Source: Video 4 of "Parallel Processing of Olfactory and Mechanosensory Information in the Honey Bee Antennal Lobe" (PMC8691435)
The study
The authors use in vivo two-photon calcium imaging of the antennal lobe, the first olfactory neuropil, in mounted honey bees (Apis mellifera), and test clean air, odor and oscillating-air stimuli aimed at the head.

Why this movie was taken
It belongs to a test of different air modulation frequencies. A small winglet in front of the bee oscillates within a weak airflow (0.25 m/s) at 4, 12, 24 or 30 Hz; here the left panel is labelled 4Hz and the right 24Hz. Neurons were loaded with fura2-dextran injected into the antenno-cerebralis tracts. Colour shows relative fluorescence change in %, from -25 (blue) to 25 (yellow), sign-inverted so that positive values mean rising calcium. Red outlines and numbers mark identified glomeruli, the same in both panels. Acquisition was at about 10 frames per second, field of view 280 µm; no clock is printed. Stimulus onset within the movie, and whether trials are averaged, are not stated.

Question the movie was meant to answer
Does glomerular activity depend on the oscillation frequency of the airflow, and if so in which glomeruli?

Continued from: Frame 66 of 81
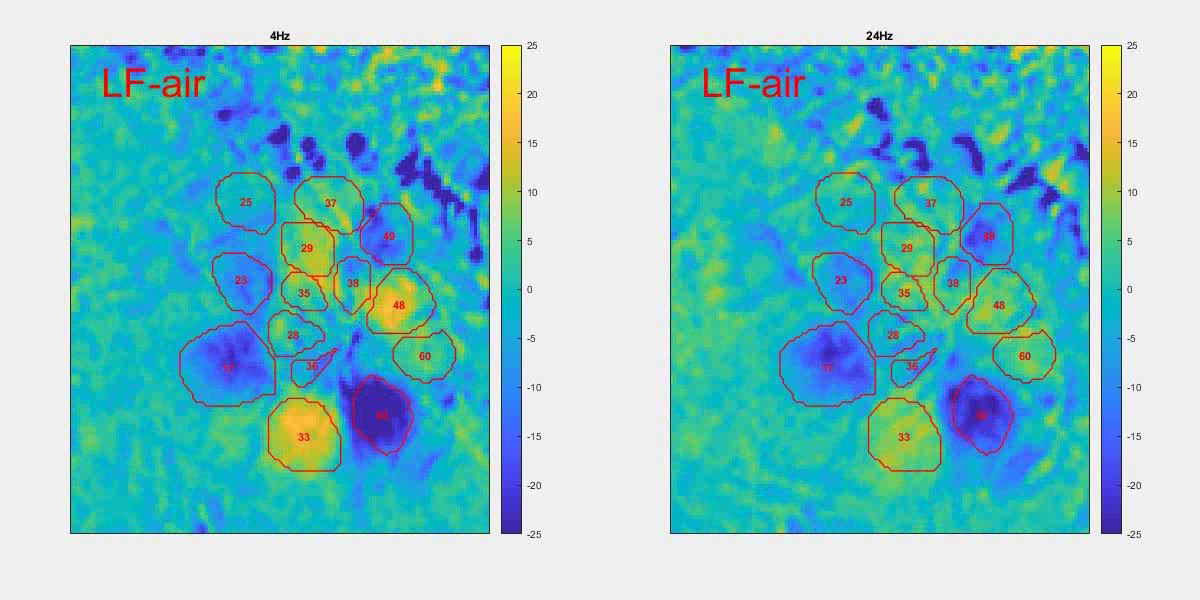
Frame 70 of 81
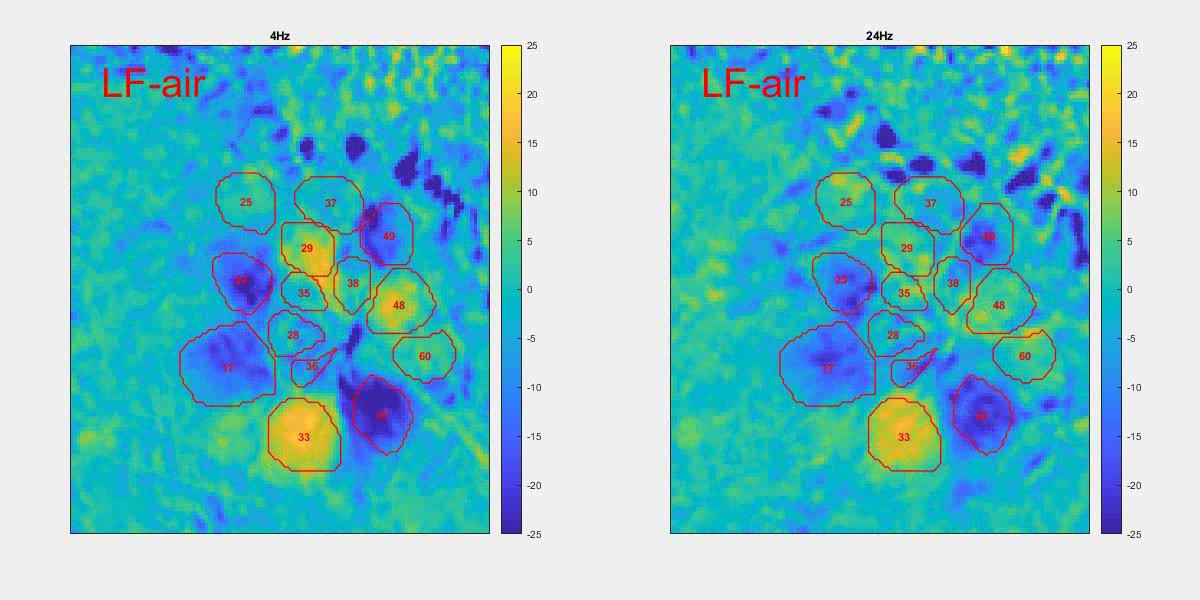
The projection neurons complete their return to a steady-air pattern in both conditions, but 33 overshoots it. At 24 Hz, 33 climbs to about 12%, mostly within 0.2 s, and then holds, matching the 12-13% at 4 Hz. Weak air alone holds 33 at only about 7%, whereas the companion run of air plus winglet reaches the same 13% at this point (Videos 1 and 3). The extra excitation is therefore probably a rebound after oscillation, independent of its frequency. Release from lateral inhibition could produce it; a GABAergic dorsal-lobe interneuron in bees is known to be inhibited during antennal vibration and to fire a rebound afterwards (PMC6731536), but nothing here shows that such cells act on 33.

Glomerulus 23 falls to about -17% at 4 Hz and -13% at 24 Hz, deeper on one side, as deep as in the first steady air. Movement-like streaks beside 23 at 24 Hz may affect its edge. Glomerulus 37 drops about 2% below rest in both, and 48 declines to about 7% and 3%, so the lobe is not simply becoming more excited.

At 24 Hz, 42 eases to about -18%, while at 4 Hz it stays near -22% with much of its area at the scale limit. That remaining difference could still be drift.

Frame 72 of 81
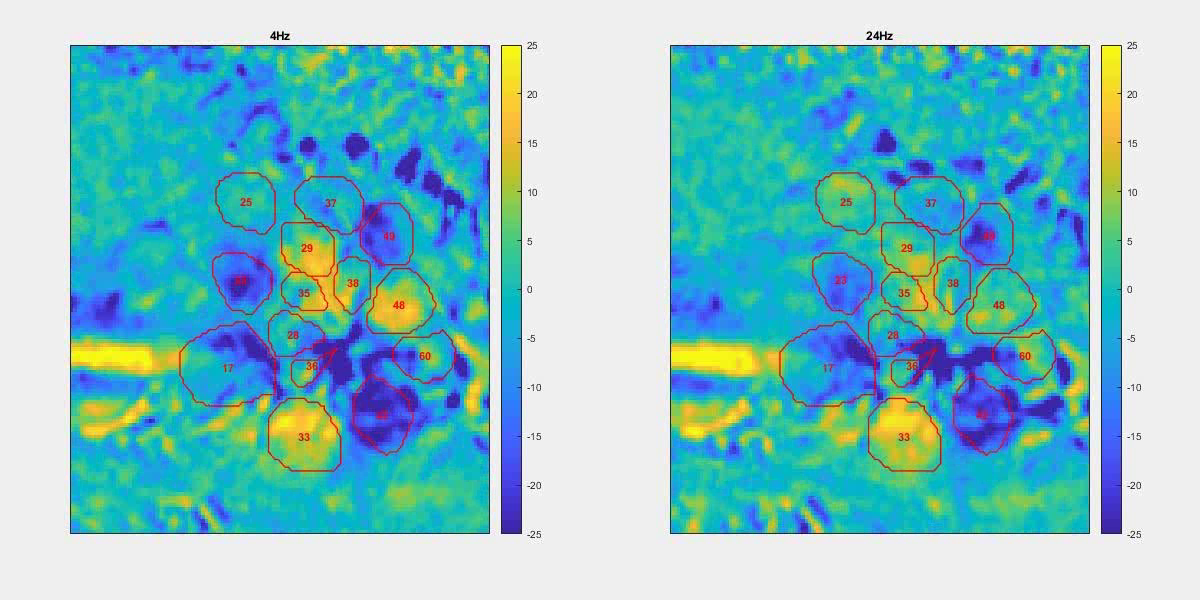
The projection neurons keep their split output as the steady airflow apparently ends: "LF-air" disappears, yet 33, 29 and 48 remain raised and 23 and 49 suppressed in both conditions. So little time, about 0.1-0.2 s, says nothing about whether these responses need the air, because calcium and local network activity can outlast their input.

One frame after the label goes, a sharp disturbance cuts across the lobe at nearly the same place in both conditions. It runs from unlabelled tissue beside 17 through 36 toward 60 and 42, ignores glomerular borders and leaves 25 and 37 almost untouched. Calcium in separate glomeruli would not change in such a strip. A weaker disturbance came just after the air label appeared, and the companion movies show both in every condition with air but neither when the winglet beats without air (Videos 1 and 3). It therefore marks the switching of the air, most likely as a brief brain jerk during part of the raster scan, although an electrical artefact from the valve is possible. On that reading, the air at the head stopped about 0.1-0.2 s after the label went.

The apparent changes in 17, 36, 42 and 60 cannot be read as off-responses or as frequency dependence.

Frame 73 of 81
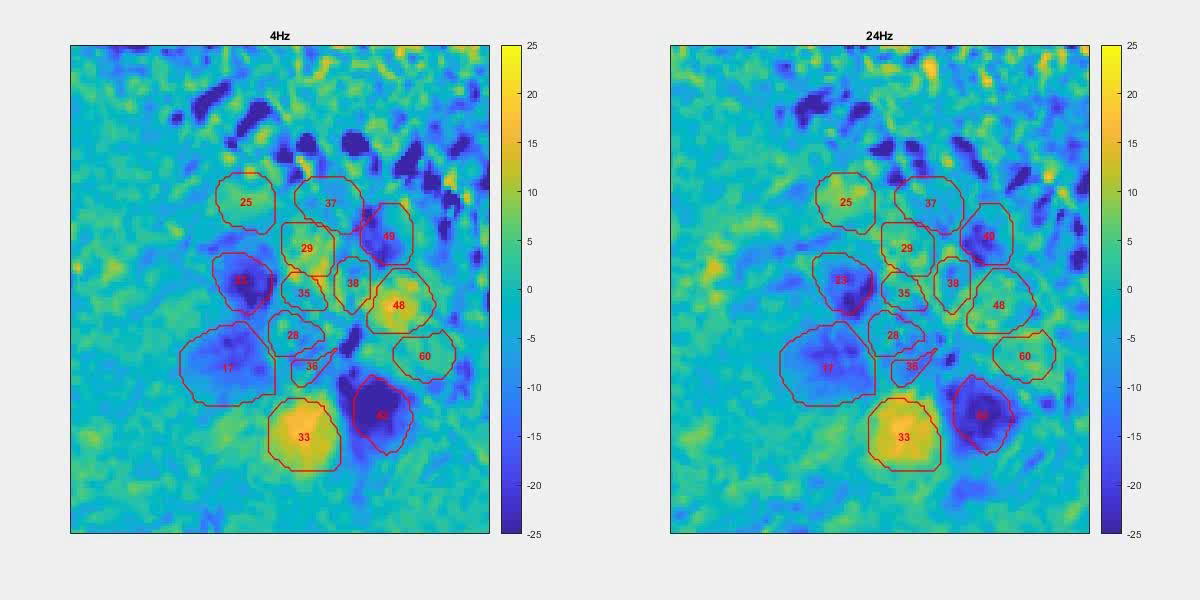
The projection neurons still carry the split output about 0.1 s after the disturbance, showing that their calcium pattern was masked rather than reset. The strip beside 17 is gone in both conditions, and 17 is again suppressed at about -12%. Glomerulus 36 returns to where it was before the strip, about -3% at 4 Hz and -9% at 24 Hz, and 42 is deeply suppressed within its outline, much of it at the scale limit at 4 Hz. Such a fast, simultaneous recovery in unrelated tissue fits a brief brain jerk or an artefact, not calcium clearing from cells.

Glomerulus 33 stays at about 12% in both, and 23 remains at about -18% and -13%, so excitation and inhibition outlast the airflow label so far, perhaps through persistent network activity or slow calcium decay. Glomerulus 29 drops from about 8-9% to 5% at 4 Hz and from about 4-5% to 3% at 24 Hz. It stood at those levels before the strip too, so this is either the first sign of relaxation or a slight shift at its streaky border. New dark patches beyond 25 and 37 suggest the tissue edge has not fully settled. Glomerulus 48 is still higher at 4 Hz, but after so many reversals this cannot be tied to frequency.

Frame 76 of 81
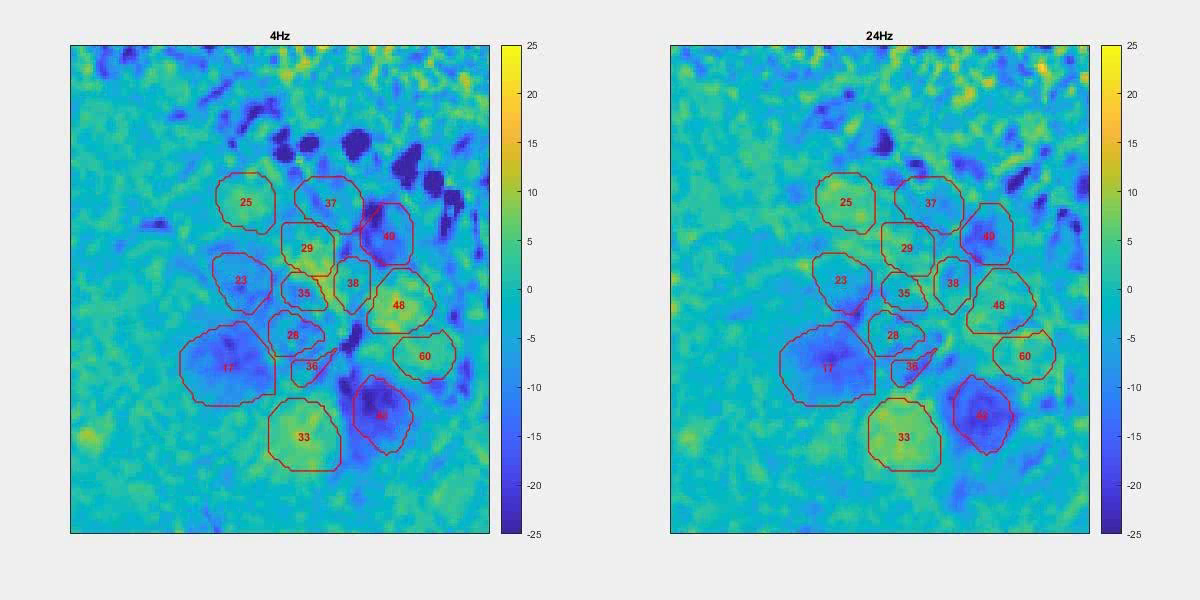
The projection neurons now relax toward rest from both directions, about half a second after the "LF-air" label disappeared. Over 0.3 s, calcium in 33 falls from about 12% to 4-6% in both conditions, starting one frame earlier at 24 Hz, and 48 slips to about 5% at 4 Hz. Meanwhile 23 recovers to about -8% at 4 Hz and -5% at 24 Hz, and 42 rises to about -17%, leaving the scale limit at 4 Hz. Opposite-signed signals shrinking together inside separate outlines fit fading excitation and inhibition better than a brain shift.

The steady air therefore probably sustained these responses. The same glomeruli relax at this moment after weak air alone (Video 1), so the cue is the air stopping rather than anything left by the winglet. Counted from the jolt, the lag is about 0.3 s, much like the lag from the opening jolt to the first responses, as expected if calcium follows spiking with a short delay.

Glomerulus 17 stays at about -12%, so its suppression outlasts that in 23, perhaps through slower inhibition. The difference in 42 has closed, leaving no stable sign of frequency dependence there.

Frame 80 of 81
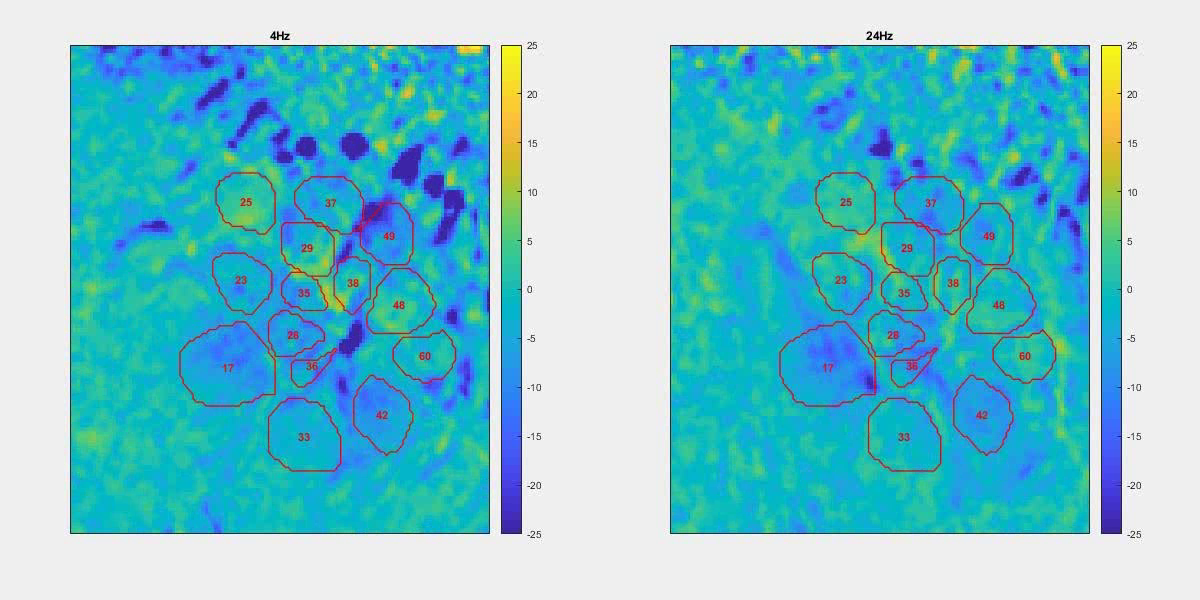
The projection neurons return close to rest in most glomeruli about 0.9 s after the "LF-air" label disappeared, with excitation and suppression fading together. In both conditions, 33 loses its remaining 4-6% rise and ends about 2-3% below rest, and 42 recovers from about -17% to about -7 to -8%, mostly in the first 0.2 s. Glomerulus 23 comes within about 4% of rest and 48 reaches it. This strengthens the case that moving air sustained the pattern, and makes a passing fluctuation less likely. The slight undershoot in 33 could be lingering inhibition or baseline drift.

Glomerulus 17 now joins in but lags, still near -7 to -9%, so its suppression is slower to end, not fixed. Glomerulus 49 recovers to about -4% at 24 Hz but stays near -10% at 4 Hz, and 37 sits about 4-6% below rest in both; both border dark bands that have not faded at 4 Hz, so displaced tissue may hold their signals down. Receptor drive and local inhibition probably both wane as the air stops, with calcium clearance adding a delay.

Those bands stay saturated while 33 and 42 recover, so a brain shift cannot easily explain those two responses. Glomerulus 33 reaches rest slightly earlier at 4 Hz, reversing the small 24 Hz lead. Both conditions thus leave the air response at nearly the same time.

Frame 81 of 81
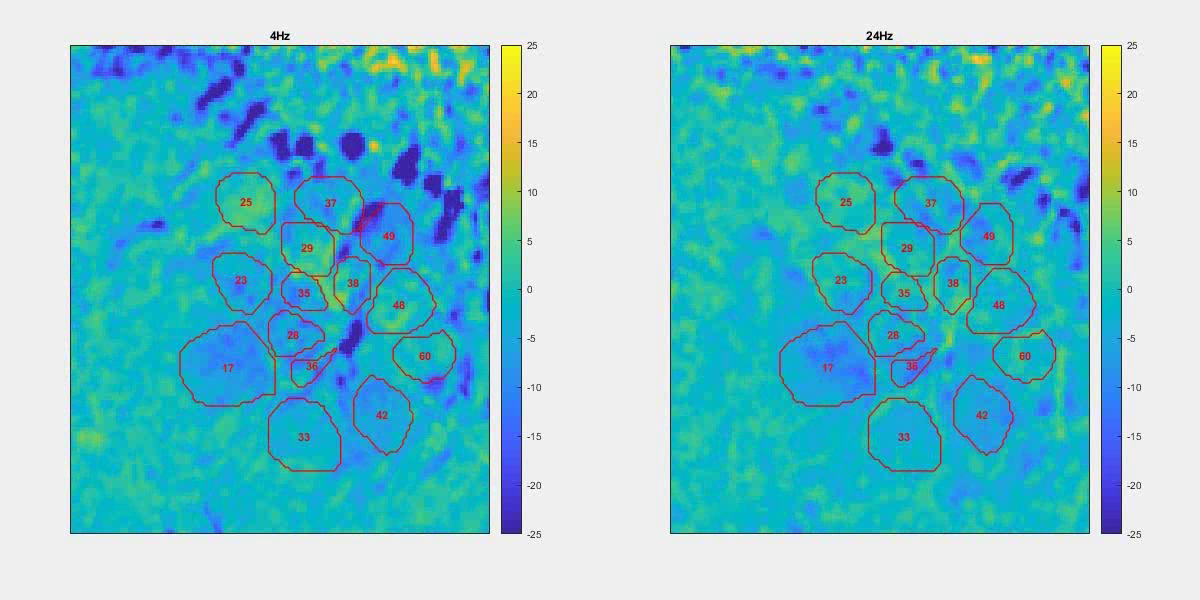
The projection neurons sit near rest in most glomeruli as the movie ends, with no new response in this last 0.1 s. Glomerulus 33 stays about 3% below zero in both conditions, so its excitation has ended, while 17 remains at about -8% and 42 at about -6%, showing that these suppressed glomeruli are still recovering. Lingering local inhibition could explain that lag, but so could slow calcium recovery or drift, and the recording stops before either reaches rest. At 4 Hz, 49 is still near -9% and 28 and 35 near -6%, beside dark bands that persist beyond 37 and 49, so the tissue there probably has not returned fully to its starting position. Glomerulus 48 is near zero in both.

The lobe thus answered moving air with a reversible, glomerulus-specific mix of excitation and suppression, and oscillation added its own change: 23 lifted, 37 and 60 raised, then reversal about a second after it ended. That added change was about equal at 4 and 24 Hz. These panels show no stable frequency dependence, which would need repeated trials and the 12 and 30 Hz conditions to test.

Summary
Olfactory receptor axons excite projection neurons within glomeruli, while local interneurons, many inhibitory, link glomeruli. Fura2-dextran loaded through the output tracts reports mainly projection-neuron calcium. Times assume about 10 frames per second.

The projection neurons began near rest. "LF-air" appeared in frame 10, and a brief jolt at frame 12 probably marks the air reaching the head. From 1.5 s, 23, 42 and 49 lost calcium, probably through local inhibition or reduced receptor drive; 33, 48 and 29 then rose and 17 began to sink from about 2.1 s, all before "Waggle" appeared in frame 25. Weak air alone produces the same signs (Video 1). About 0.4-0.7 s into oscillation, 23 rose toward rest, 37 went from at or below rest to about +6% and then 9-11%, and 60 and 48 rose, while 42 stayed deeply suppressed. "Waggle" ended after frame 54; about a second later 23 and 49 fell, 37 and 60 lost their rises, and 33 climbed to about 12-13%. "LF-air" ended after frame 70, a second jolt followed at frame 72, and most responses faded between 7.5 and 8 s, with 17 and 42 still low at the end.

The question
Partly answered. Oscillation does change glomerular output: 23, 37 and 60 shift with it, whereas in air alone 23 stays near -10% and 37 near rest (Video 1), and the winglet without airflow raises 37, 48 and 60 and lowers 42 (Video 3). The size of this change does not depend clearly on frequency: relative to the preceding steady air, 23 rises by about 10% at 4 Hz and 11% at 24 Hz, and 37 by about 12% and 13%. Remaining differences are weak evidence. Glomerulus 33 is about 5% higher at 24 Hz during most of the oscillation, but was so before it; 17 is about 3% deeper at 24 Hz, a gap that began in steady air; 48 rises faster at 24 Hz and then matches 4 Hz; 49 recovers more at 24 Hz but borders moving tissue. Glomerulus 42 is clipped at the scale's limit in both, which could hide a difference, and movement weakens 29, 37 and 38. The 12 and 30 Hz conditions are absent, and trial numbers are not given, so a small effect of frequency cannot be excluded.

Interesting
First, 23 is suppressed by steady air, near rest during and for about a second after oscillation, then suppressed again, at both frequencies (frames 24, 52, 70). Adaptation is unlikely, because 23 stays suppressed in steady air of the same duration without the winglet (Video 1). Oscillation may relieve its inhibition or add drive. Confidence in the link to oscillation is high for this recording, low for the mechanism. Imaging receptor axons, and fixing the antennal joints to limit Johnston's organ input, would separate receptor from mechanosensory routes.

Second, 33 dips soon after oscillation begins and overshoots after it ends, reaching about 12-13% at either frequency, against about 7% in air alone (frames 32-33, 66-70). Release from lateral inhibition could produce this rebound. Confidence is moderate for the rebound, since a third run shows it too (Video 3), and low for the cause. Blocking GABA receptors while varying the duration of oscillation would test it.

Third, 42 falls by more than 20%. In another fura2 study of bee projection neurons, decreases were always small because resting calcium is already low (PMC3825135), so this drop is unusually large. Glomerulus 42 may have high resting activity that air suppresses, or a focus shift may add to it; its sharp outline and its recovery when air stops favour a neural part. Confidence is moderate. Recording baseline firing, with a calcium-insensitive reference dye, would separate the two.

